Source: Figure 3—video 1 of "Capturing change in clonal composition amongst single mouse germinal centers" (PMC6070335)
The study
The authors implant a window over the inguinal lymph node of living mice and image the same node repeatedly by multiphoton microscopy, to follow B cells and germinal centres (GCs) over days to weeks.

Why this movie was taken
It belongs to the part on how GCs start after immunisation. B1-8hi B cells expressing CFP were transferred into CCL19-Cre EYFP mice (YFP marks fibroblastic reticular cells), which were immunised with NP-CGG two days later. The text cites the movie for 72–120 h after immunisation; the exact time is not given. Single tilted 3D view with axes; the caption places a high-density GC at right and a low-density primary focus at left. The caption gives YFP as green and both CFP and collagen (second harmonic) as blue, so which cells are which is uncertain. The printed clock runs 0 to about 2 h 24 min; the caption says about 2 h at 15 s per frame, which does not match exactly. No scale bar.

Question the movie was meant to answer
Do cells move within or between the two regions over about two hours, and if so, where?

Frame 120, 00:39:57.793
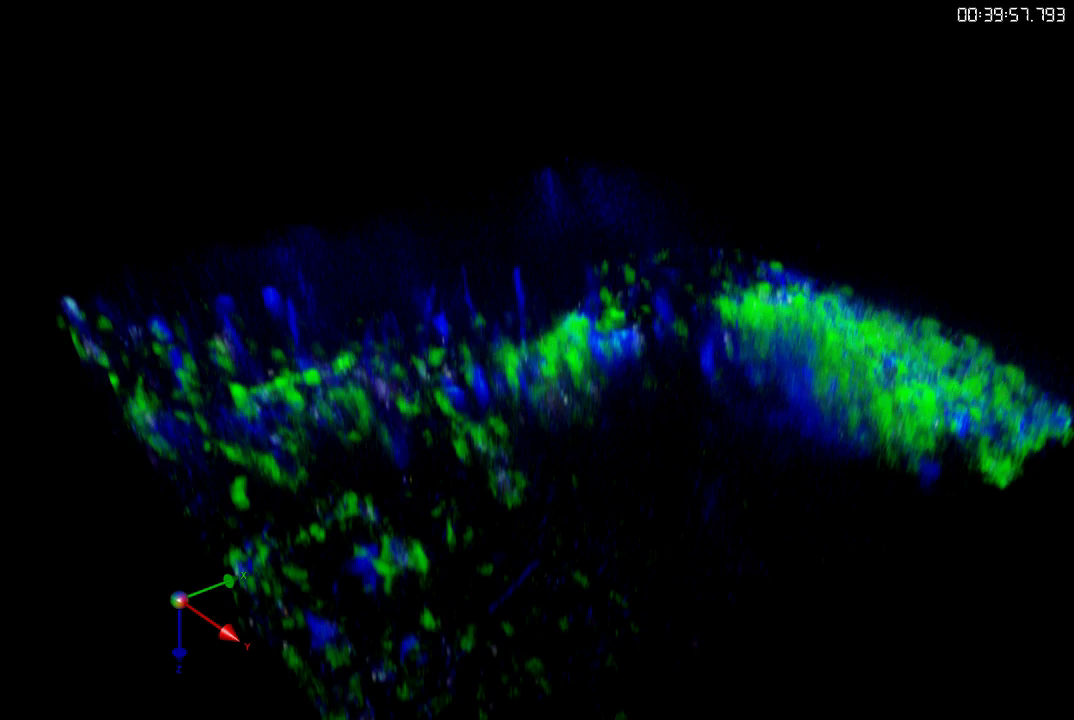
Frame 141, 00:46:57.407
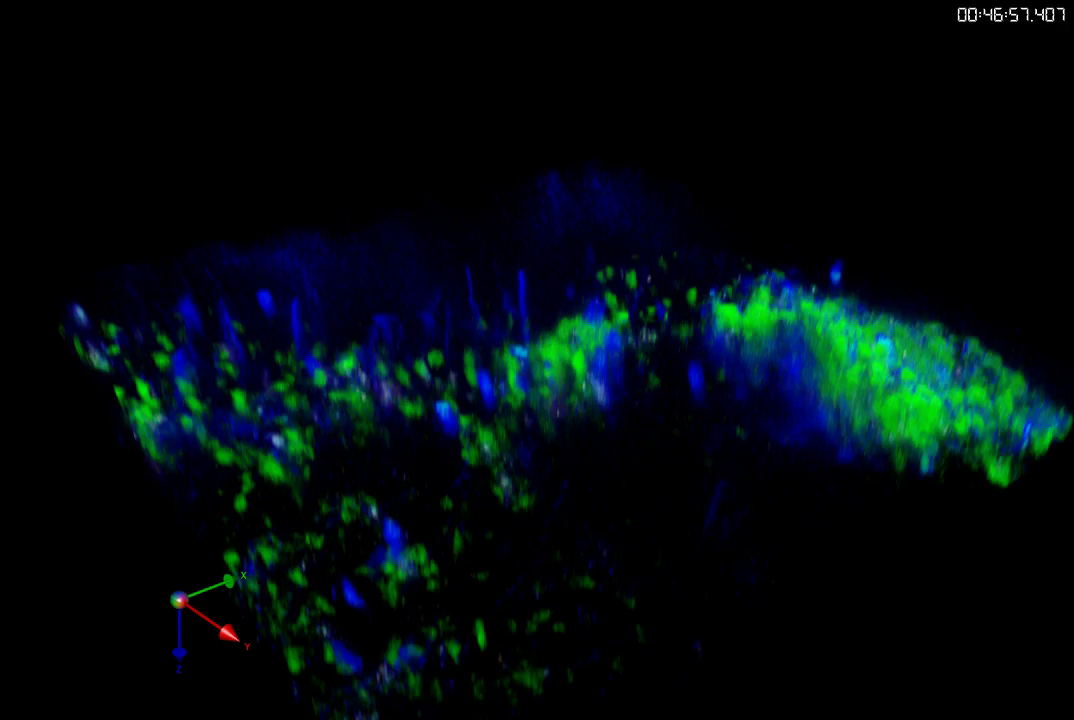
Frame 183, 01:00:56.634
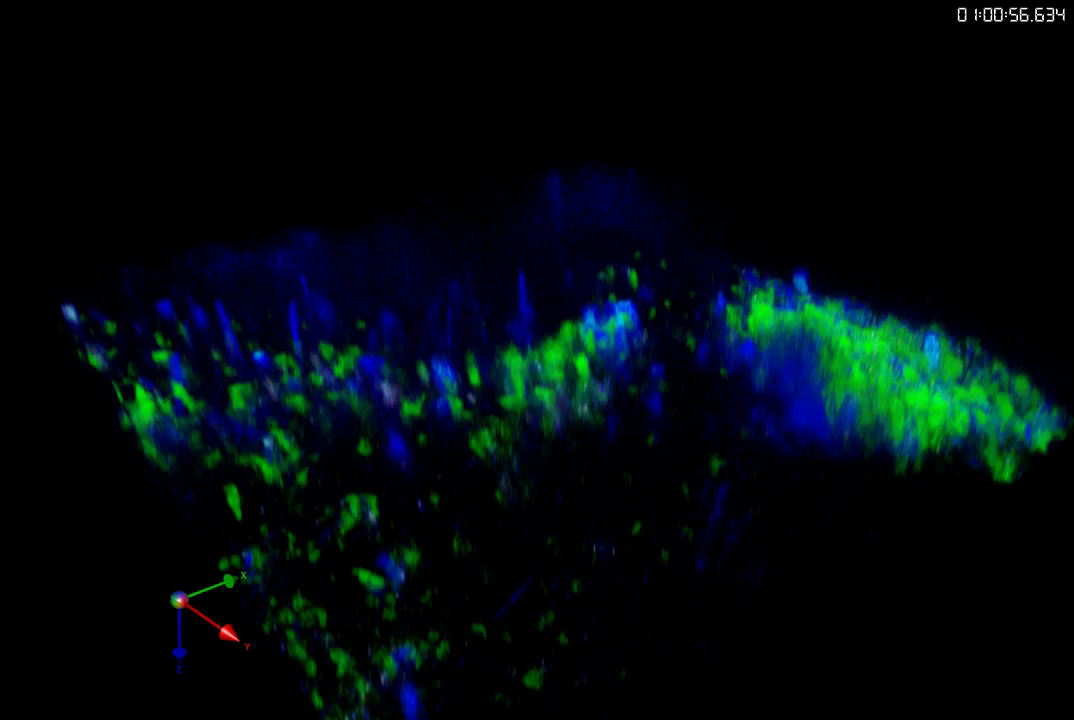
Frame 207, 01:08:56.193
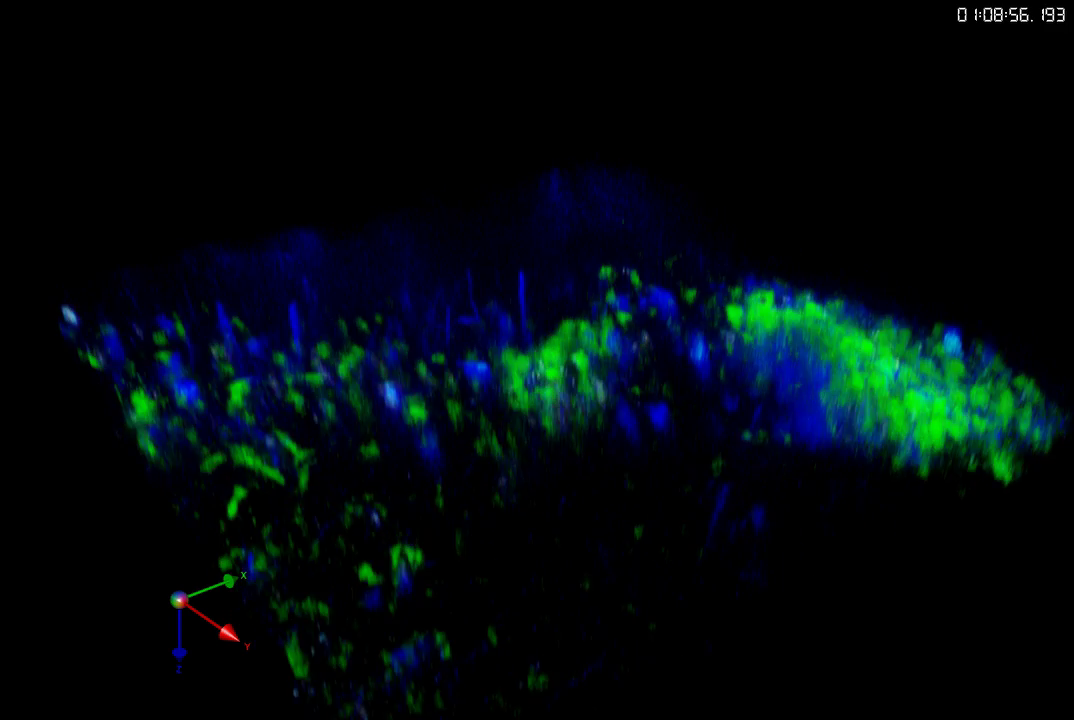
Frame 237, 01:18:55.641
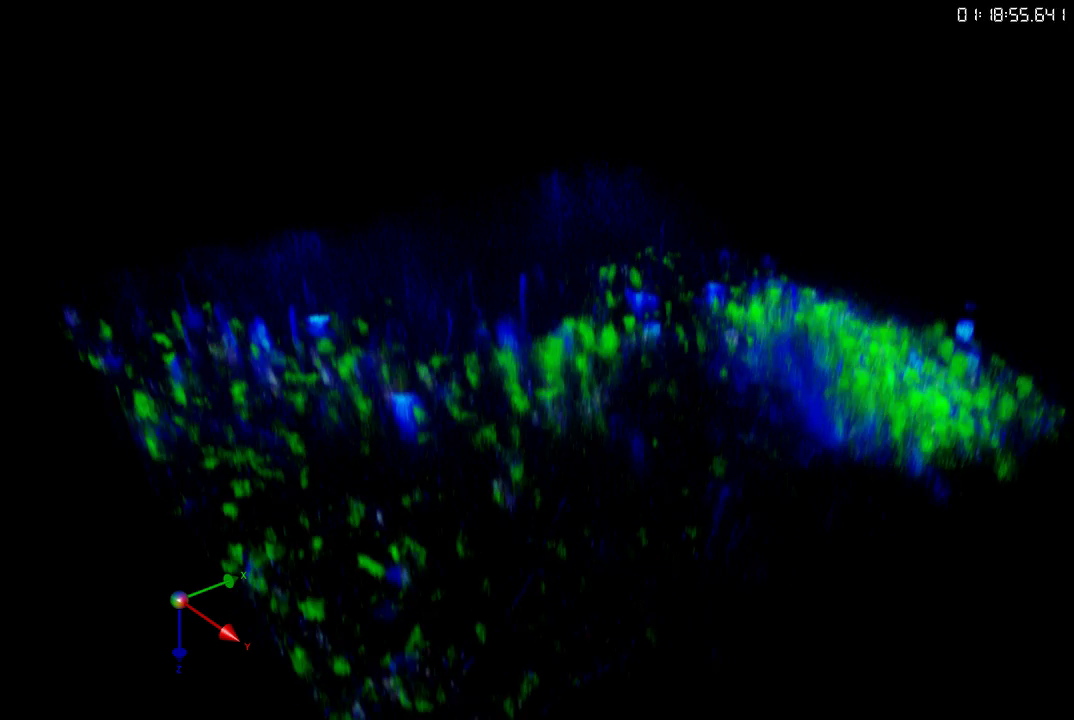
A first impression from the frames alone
The GC mass comes to look like two adjoining compartments with a broad shared boundary. Early, the CFP/collagen patch lies mainly deep and at the near side of the YFP mass. By about frames 345–407 it fills the gap-facing half up to near the superficial margin, while YFP signal fills the far half. Little CFP is seen within the YFP half, although a GC founded by transferred CFP B cells should be rich in CFP. GCs are known to have a B-cell-dense dark zone and a light zone with follicular dendritic cells, which can derive from Ccl19-lineage stroma. The two halves might therefore be early zones, or a B-cell mass beside a stromal bed. This would place the true B-cell accumulation in the patch. Fading of overlying YFP or tissue movement could expose an arrangement that was already there.

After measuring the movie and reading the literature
Germinal centre's two-part look was there already
In this one germinal centre, a patch of probable transferred B cells sat beside a bright YFP-labelled region in all 145 recorded volumes, so the two-part look did not form during the movie; it became clearer as the green signal faded and the tissue shifted, although a real brightening of the patch is left unexplained.

The tests that would settle this, separating CFP from collagen, staining and reslicing the stack, cannot be run on a single rendered view. What follows concerns one GC.

A germinal centre founded by CFP+ B cells should contain a dense CFP mass. The blue patch beside the YFP region is the likeliest candidate. It is granular, and its texture is less stable than the YFP half in 3 of 3 time blocks and than the collagen capsule in 2 of 3; in the last block the capsule is less stable, probably through noise. B cells are inferred, not proven.

The two compartments do not emerge. In 145 of 145 volumes the patch is bluer and the far region greener, with an edge between them. The edge stays at x=831-841 for 107 volumes, then moves to about 887 after frame 318. Meanwhile GC green falls 75% and blue 35%, the rim fades in both channels and YFP tissue moves by about 10-18 px. Halving early green reproduces the late blue-dominant share (0.57 against 0.55). The late look is mainly exposure of what was there.

Three measurements speak against this being the whole story. Simulated fading gives the wrong patch shape. The edge moves further than the tissue. And patch blue rises from 72 to 122 by frames 300-330 with the far half level, including 1.67-fold in pixels with almost no green over them, so unmasking is not the cause. Tissue rising or rotating, better optical access, or cells gathering remain open. No cells were tracked.

Are the halves light and dark zones? In the sister movie YFP is lower on labelled FDCs in 77 of 77 volumes, but only modestly (14.9 against 22.6), and CFP cells mix with FDCs (CFP higher on FDC pixels in 47 of 77). This weighs against a YFP-bright light zone without excluding it. Follicle-edge or interfollicular stroma fits the YFP crescents in Figure 3E and Figure 2-supplement 1 and known Ccl19-expressing stroma at the T-B border and GC-T zone interface, but is inferred. The sister movie does not show a CFP half beside a YFP half (0 of 1).

The paper pictures the static arrangement in follicle ii (Figure 3C and E), though not in follicle i (Figure 3D), and the passages read do not discuss it. Left as new is only an unexplained brightening in one patch. Interest is low.

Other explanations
1) Patch is collagen: ~10%. Against: granular look; texture less stable than capsule at 3-volume lag in 2 of 3 time blocks (0.52 v 0.72; 0.45 v 0.69), and than the YFP half in 3 of 3. For: in the last block the capsule is less stable (0.22 v 0.40), probably noise; spectra not separated. 
2) YFP half = FDC light zone: ~15%. Against: in video 2, YFP is lower on FDC-bright pixels than elsewhere in 77 of 77 volumes. But the difference is modest (mean 14.9 v 22.6), so FDCs there are not YFP-free. My first version of this test used masks that favoured low YFP and is withdrawn. No zone marker in the main movie. For: two-sided shape; both zones have stromal networks. 
3) YFP half = follicle-edge or interfollicular Ccl19-lineage stroma: ~60%, inferred. For: YFP crescents at follicle margins in Figure 3E and Figure 2-S1. Against: not stained; many YFP objects look round. 
4) CFP cells truly gather in the patch within ~100 min: ~15%. For: brightening in green-free pixels. Against: no cell counts or tracks; GC deforms locally; edge stable until ~frame 318. 
5) Green hiding blue in the rendering as main cause of the patch's brightening: ~10%, since green-free pixels brighten as much (1.67-fold v 1.50-1.52 under green). Minor occlusion at the edge possible (green-blue correlation -0.46 to -0.49).

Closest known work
Nearest: PMC6070335 (source, opened): pictures the static arrangement in Figure 3C/E; single planes on daily visits, no 2 h course. Left as new: only the unexplained patch brightening over ~100 min in one GC. Others opened (passages): PMC3828484, dark-zone CXCL12 reticular cells against light-zone FDCs, marker-stained, not Ccl19-lineage against CFP; PMC5881458, CCL19-rich reticular cells at the GC-T zone interface, a possible identity for such a stromal bed, no such live imaging in passages read; PMC10307622, Ccl19-expressing reticular cells at the T-B border and separate light- and dark-zone FDC subsets; PMC7376062, follicle stroma as FDCs and outer reticular cells. PMC13059123, abstract only: serial imaging of spleen GCs.

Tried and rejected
Formation over time: rejected as main cause (145 of 145 volumes already two-sided). Fading alone: rejected as a full account; shape and patch gain do not fit. Unmasking by green as cause of brightening: came out against, green-free pixels brighten too. Video 2 test with channel-dominance masks: biased, replaced by a red-only mask. Capsule registration: unstable (jumps to 67 px); YFP block shifts used instead, while patch and capsule block shifts are noisy. First drift script failed. Not possible here: spectral unmixing, reslicing, staining. Not attempted: cell tracking, as cells overlap in one projected view. Eight searches found no paper with this time course.

